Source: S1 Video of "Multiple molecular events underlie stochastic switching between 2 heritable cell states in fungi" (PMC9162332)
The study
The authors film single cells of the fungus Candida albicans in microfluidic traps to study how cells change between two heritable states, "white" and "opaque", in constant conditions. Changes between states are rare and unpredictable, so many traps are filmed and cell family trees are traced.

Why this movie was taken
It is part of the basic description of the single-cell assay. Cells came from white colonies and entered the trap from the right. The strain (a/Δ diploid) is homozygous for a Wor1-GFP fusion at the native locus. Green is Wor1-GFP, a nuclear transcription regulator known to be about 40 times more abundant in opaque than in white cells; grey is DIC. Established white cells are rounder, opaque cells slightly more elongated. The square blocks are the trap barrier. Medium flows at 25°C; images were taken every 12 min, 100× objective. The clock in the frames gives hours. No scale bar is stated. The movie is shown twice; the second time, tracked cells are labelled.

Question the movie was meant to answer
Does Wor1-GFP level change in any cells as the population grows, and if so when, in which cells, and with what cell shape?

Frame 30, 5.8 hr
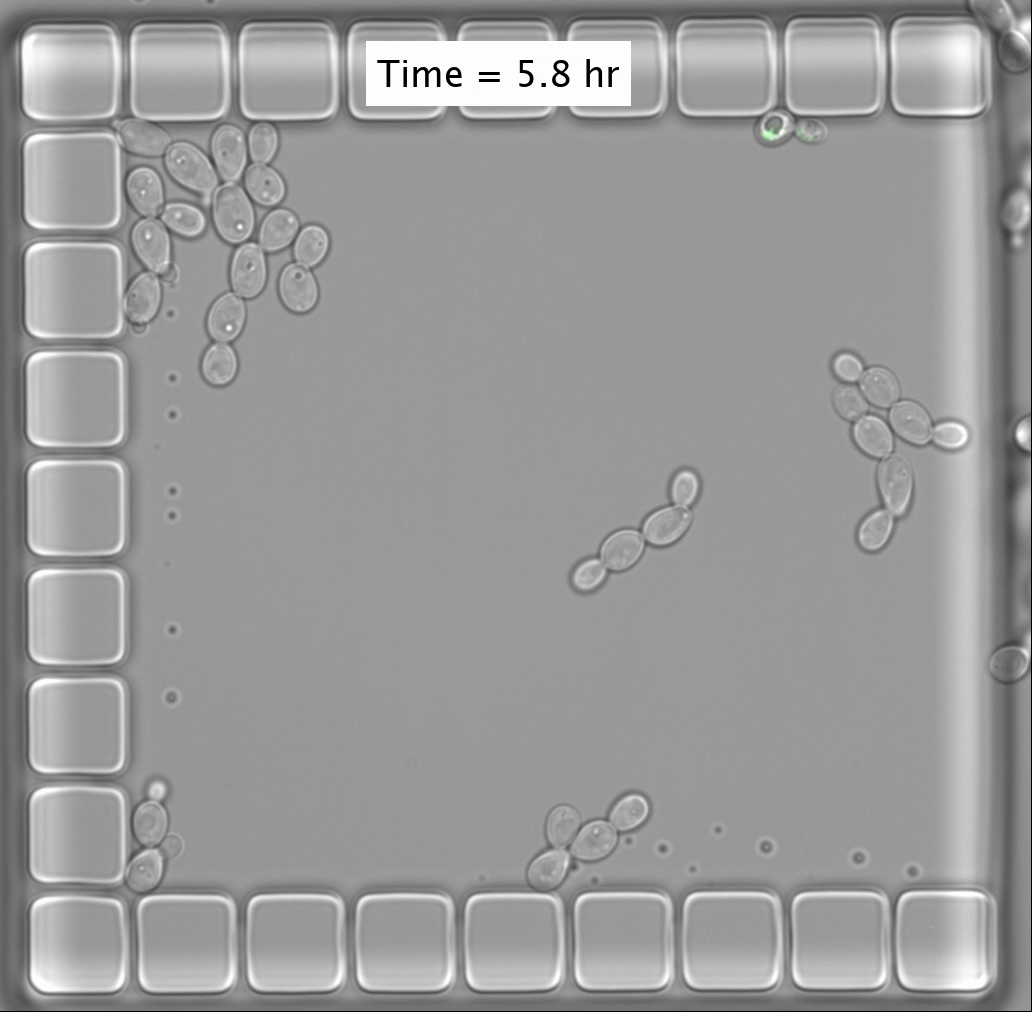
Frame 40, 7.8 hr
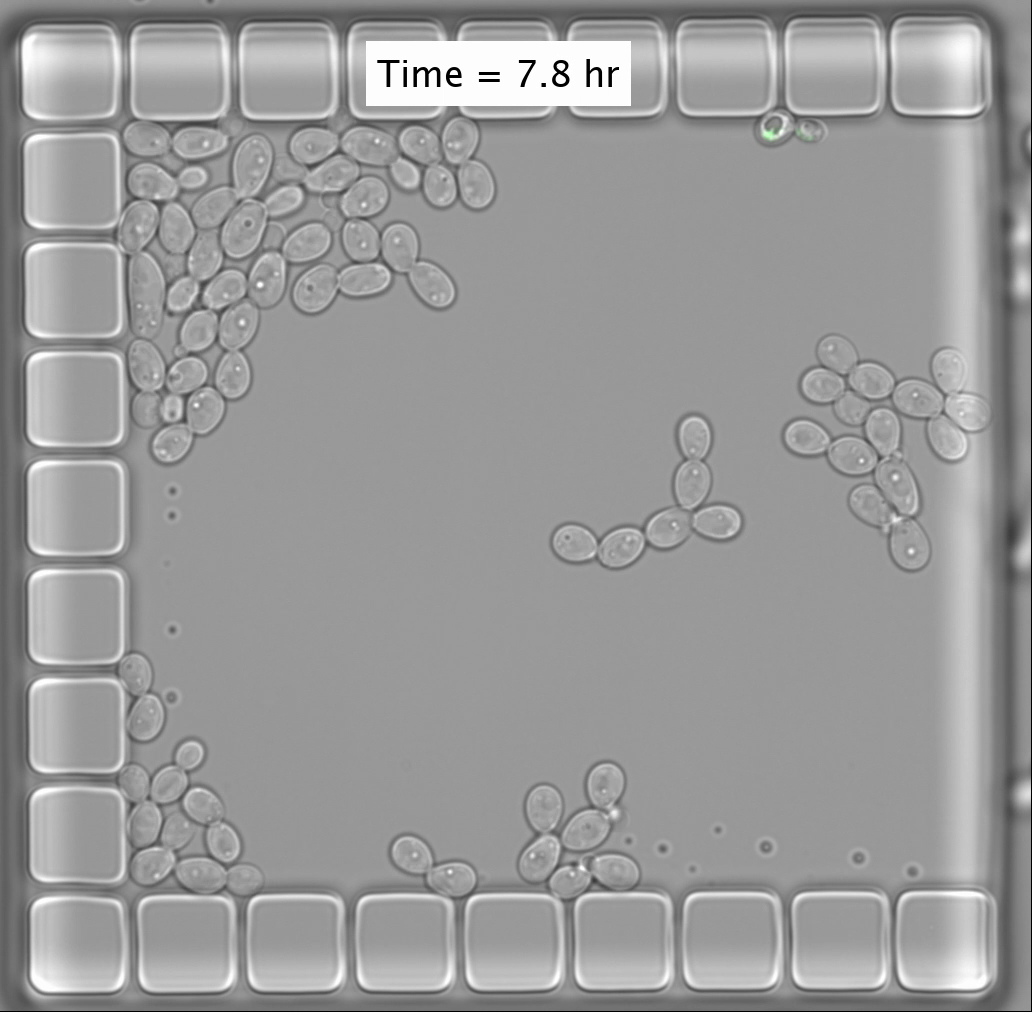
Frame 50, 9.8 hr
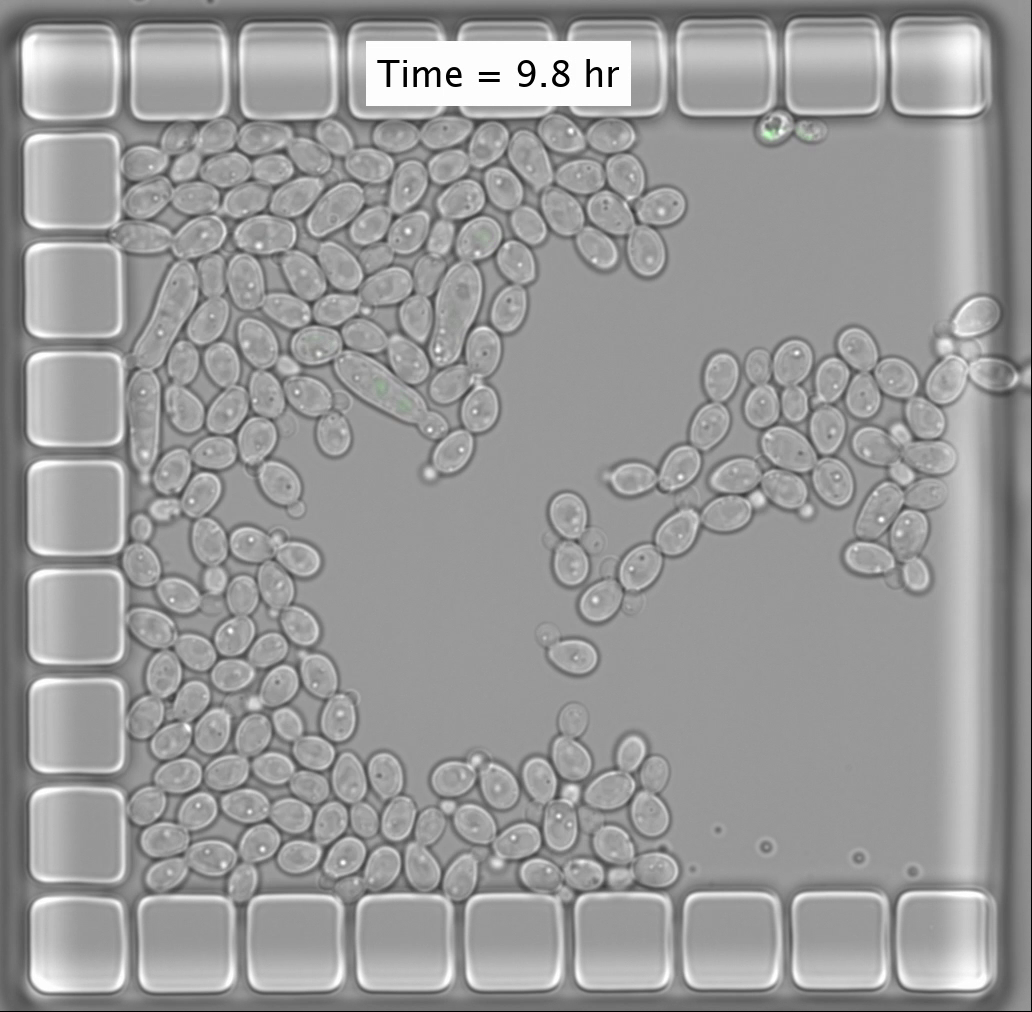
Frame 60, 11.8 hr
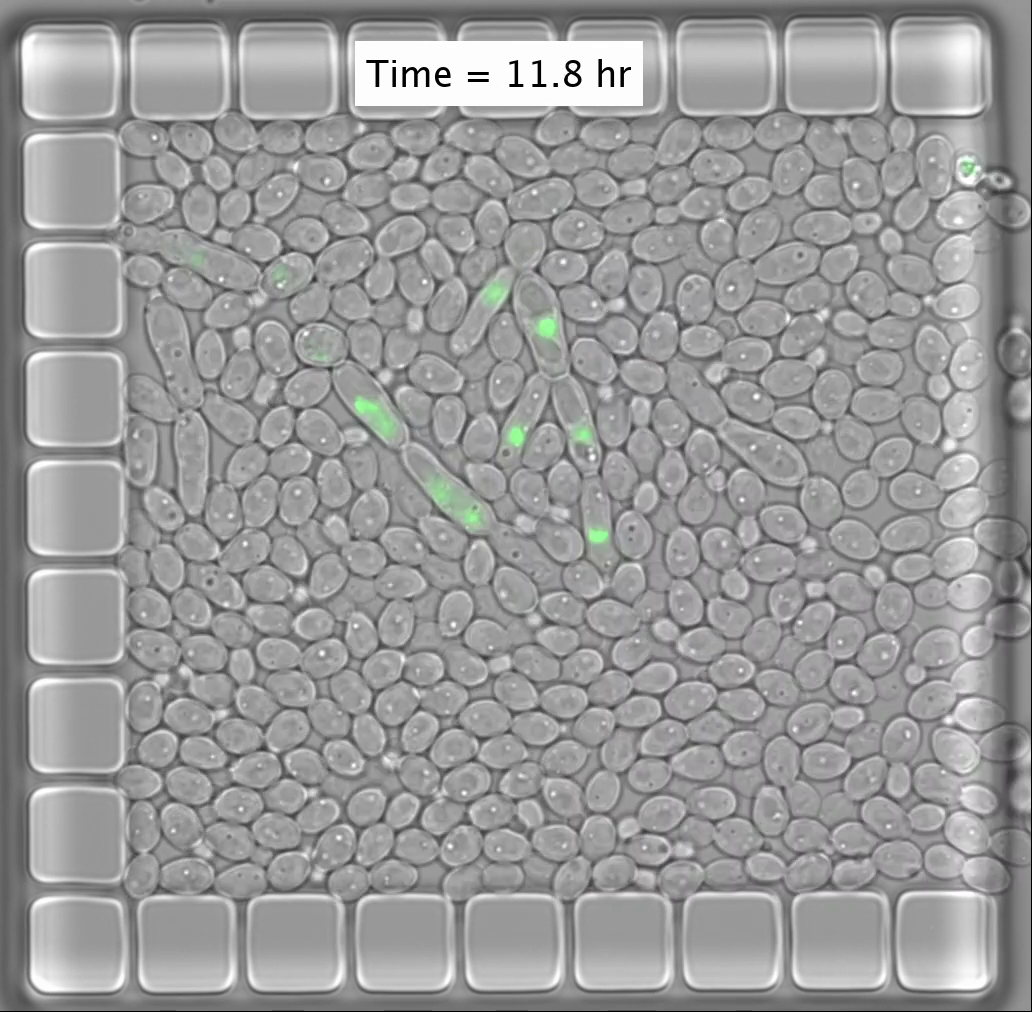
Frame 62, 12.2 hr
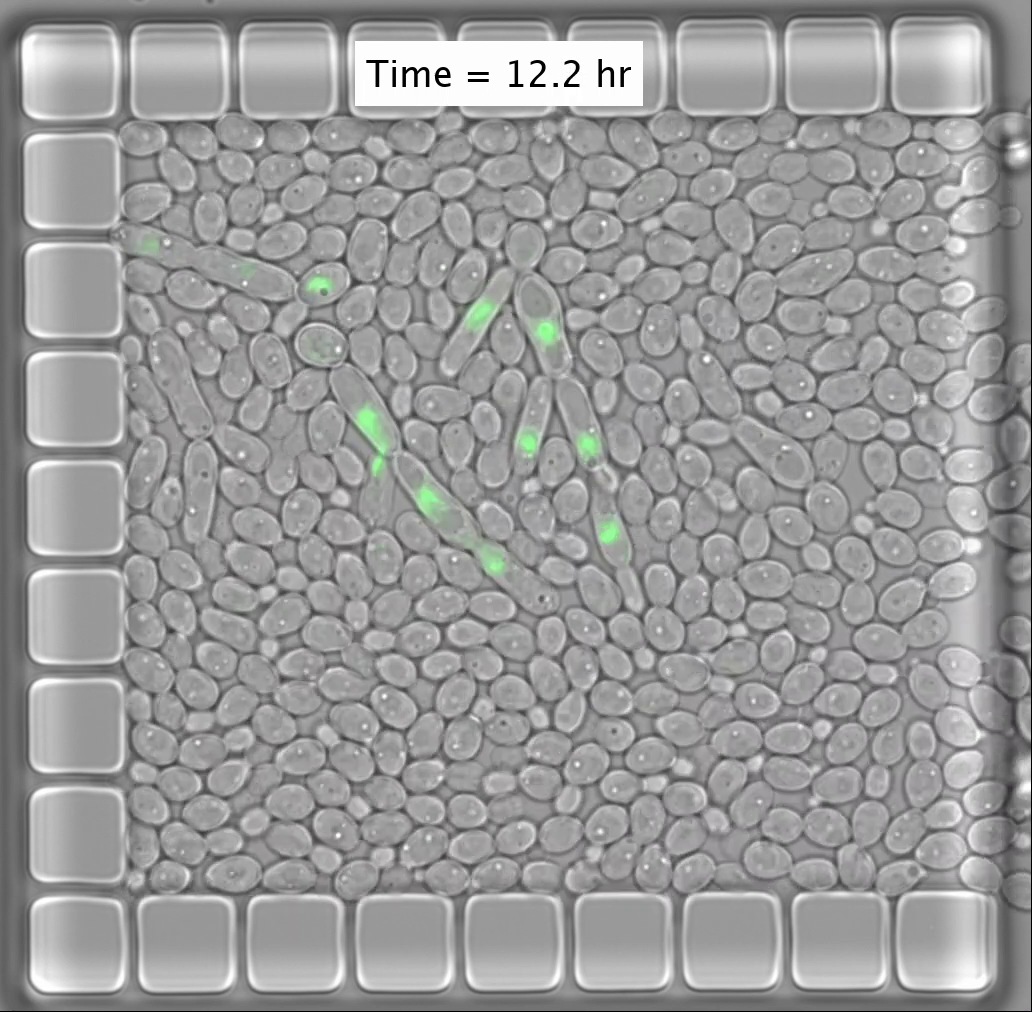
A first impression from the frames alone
Separate branches of one family start switching within a few hours, as if a predisposition was inherited several divisions earlier. Seen: three cells in different branches lengthen at about 7.4-8.2 hr. Wor1-GFP becomes visible in the aunt at 9.4 hr and the niece at 9.6 hr, and in the barrier oval again from about 11 hr, while hundreds of cells in the same medium stay dark. The pedigree traces the early lit cells to two cells budded at about 1.6 hr. Known: unaided threshold crossing by a rare switch should be nearly independent between cousins. Inference: the family carried a silent heritable state for several divisions, such as slightly raised Wor1 or a partner regulator, a chromatin state or a ploidy change, that made switching likely within a time window. The cells also share a neighbourhood, so a local cause is not excluded.

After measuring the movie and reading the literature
Related cells switch together; the paper reports it
In one trap, three groups of cells descended from a single founder yeast cell turned on the opaque-state regulator within about four hours, a pattern that the source paper already reports and explains as an inherited readiness to switch, although this one trap cannot rule out chance.

The tests that would settle the inheritance claim cannot be run here. They need many traps, shuffled pedigrees and separated relatives; each movie labels one family. Three of three labelled switching groups lie in one family, but that family is roughly half the cells by eye at 8.2 h, so chance alone would give this about one time in eight. This movie alone does not reject independent switching, especially in a strain that forms opaque sectors in 52% of colonies against 1.3% for wild type.

What is seen is solid in outline. White Candida albicans cells fill the trap, and the authors' labels name the founder's descendants. Cells 2 and 1.1 bud at 1.6 h. Cells 2.3, 1.1.3 and 1.1.2.1 lengthen at about 7.4-8.6 h. Persistent nuclear Wor1 appears in 1.1.3 at 9.4 h, and in 1.1, 1.1.2 and 1.1.2.1 by 9.6 h; in 2 and 2.4 from 11 h; and in 1.1.1.2 and its buds at 13-13.8 h. Labelled relatives 0, 1, 1.2, 2.1, 2.2, 2.3 and 3.1 show no visible green at 14 h.

Three parts of the first report must be narrowed. The aunt and niece belong to one connected group of mother, two daughters and granddaughter, the synchronous pattern of Fig 2E. Cell 2.3 lengthened without switching, with no green in six of six frames measured. And the earliest faint signals are weak evidence: brief flickers of similar brightness occur in other cells, including one low in the trap.

The second movie, from a strain with near-normal switching, shows the same mix of lit and dark relatives (one of one), but it was chosen to show it. A purely local cause fits poorly, since dark labelled cells lie beside lit ones and the entrance branch switches far away, but no formal proximity test was made.

The paper makes this its main conclusion. In 168 traps, event counts match Poisson expectation only if mixed-fate pedigrees count as one event, p 0.986 against 0.0034. It draws such pedigrees, gives one to four divisions from predisposition to switching, and suggests a rare low Wor1 burst. This trap appears in Fig 1D and, with labels, in S1 Fig D. The cause of the predisposition is untested here and there. The finding is a fair independent reading of a published result, so interest is low.

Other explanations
1. Independent switches in a high-switching strain. For: rates; only three groups; family about half the trap, chance about 0.125. Against: the paper's Poisson test in mGFP, a different strain. About 0.3 for the 2-versus-1.1 link here; about 0.15 in general.

2. Local cause (neighbours, crowding, barrier). For: groups 1 and 2 share a neighbourhood. Against: dark labelled 1 and 1.2 lie beside lit cells; 1.1.1.2 switches near the entrance. No formal proximity test. About 0.1 to 0.2, not excluded.

3. Direct mother-daughter synchrony alone. Fully explains aunt and niece (Fig 2E pattern). Does not explain groups 2 and 3.

4. Ploidy change as cause. Paper: polyploidy accompanies some switching but is not required (Fig C). Two green spots in 1.1.3 at 9.8 h could equally be a consequence. About 0.05, untested.

5. Imaging artefact. For: isolated faint flickers exist. Against, for the persistent signals: compact spots that grow and are inherited, with the long dark cell as negative control. Rejected for group onsets, not for the 8.8 h signals.

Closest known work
PMC9162332 (source, opened): same phenomenon, same inference, with statistics on 168 mGFP traps. Left as new: nothing beyond the timings of this one pedigree.
Source reference 56 (GAL network without negative feedback, S. cerevisiae): correlated activation in pedigrees, at times separated by non-activating cells, as described in the source; not found in my search, not opened.
PMC3699475 (passages opened): multigeneration single-cell tracking of silencing in budding yeast; inherited states, different system.
PMC8546583 (passages opened): opaque commitment in induced populations; no pedigree passage found.
PMC7018508 (abstract only): cousin correlations in cell-cycle length; similar logic, different trait.

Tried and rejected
Automatic cell counting failed twice (barrier hits; whole-field mask) and is unused; only a by-eye share of about half is given. Lengthening as a marker of commitment: rejected, since 2.3 lengthens and stays dark and the paper says it is neither necessary nor sufficient. The 8.8 h signal in 1.1.3 as its onset: rejected, no better than isolated flickers. The claim that all unrelated cells stayed dark: dropped, because unrelated cells are unlabelled and were not traced after the clusters merged.

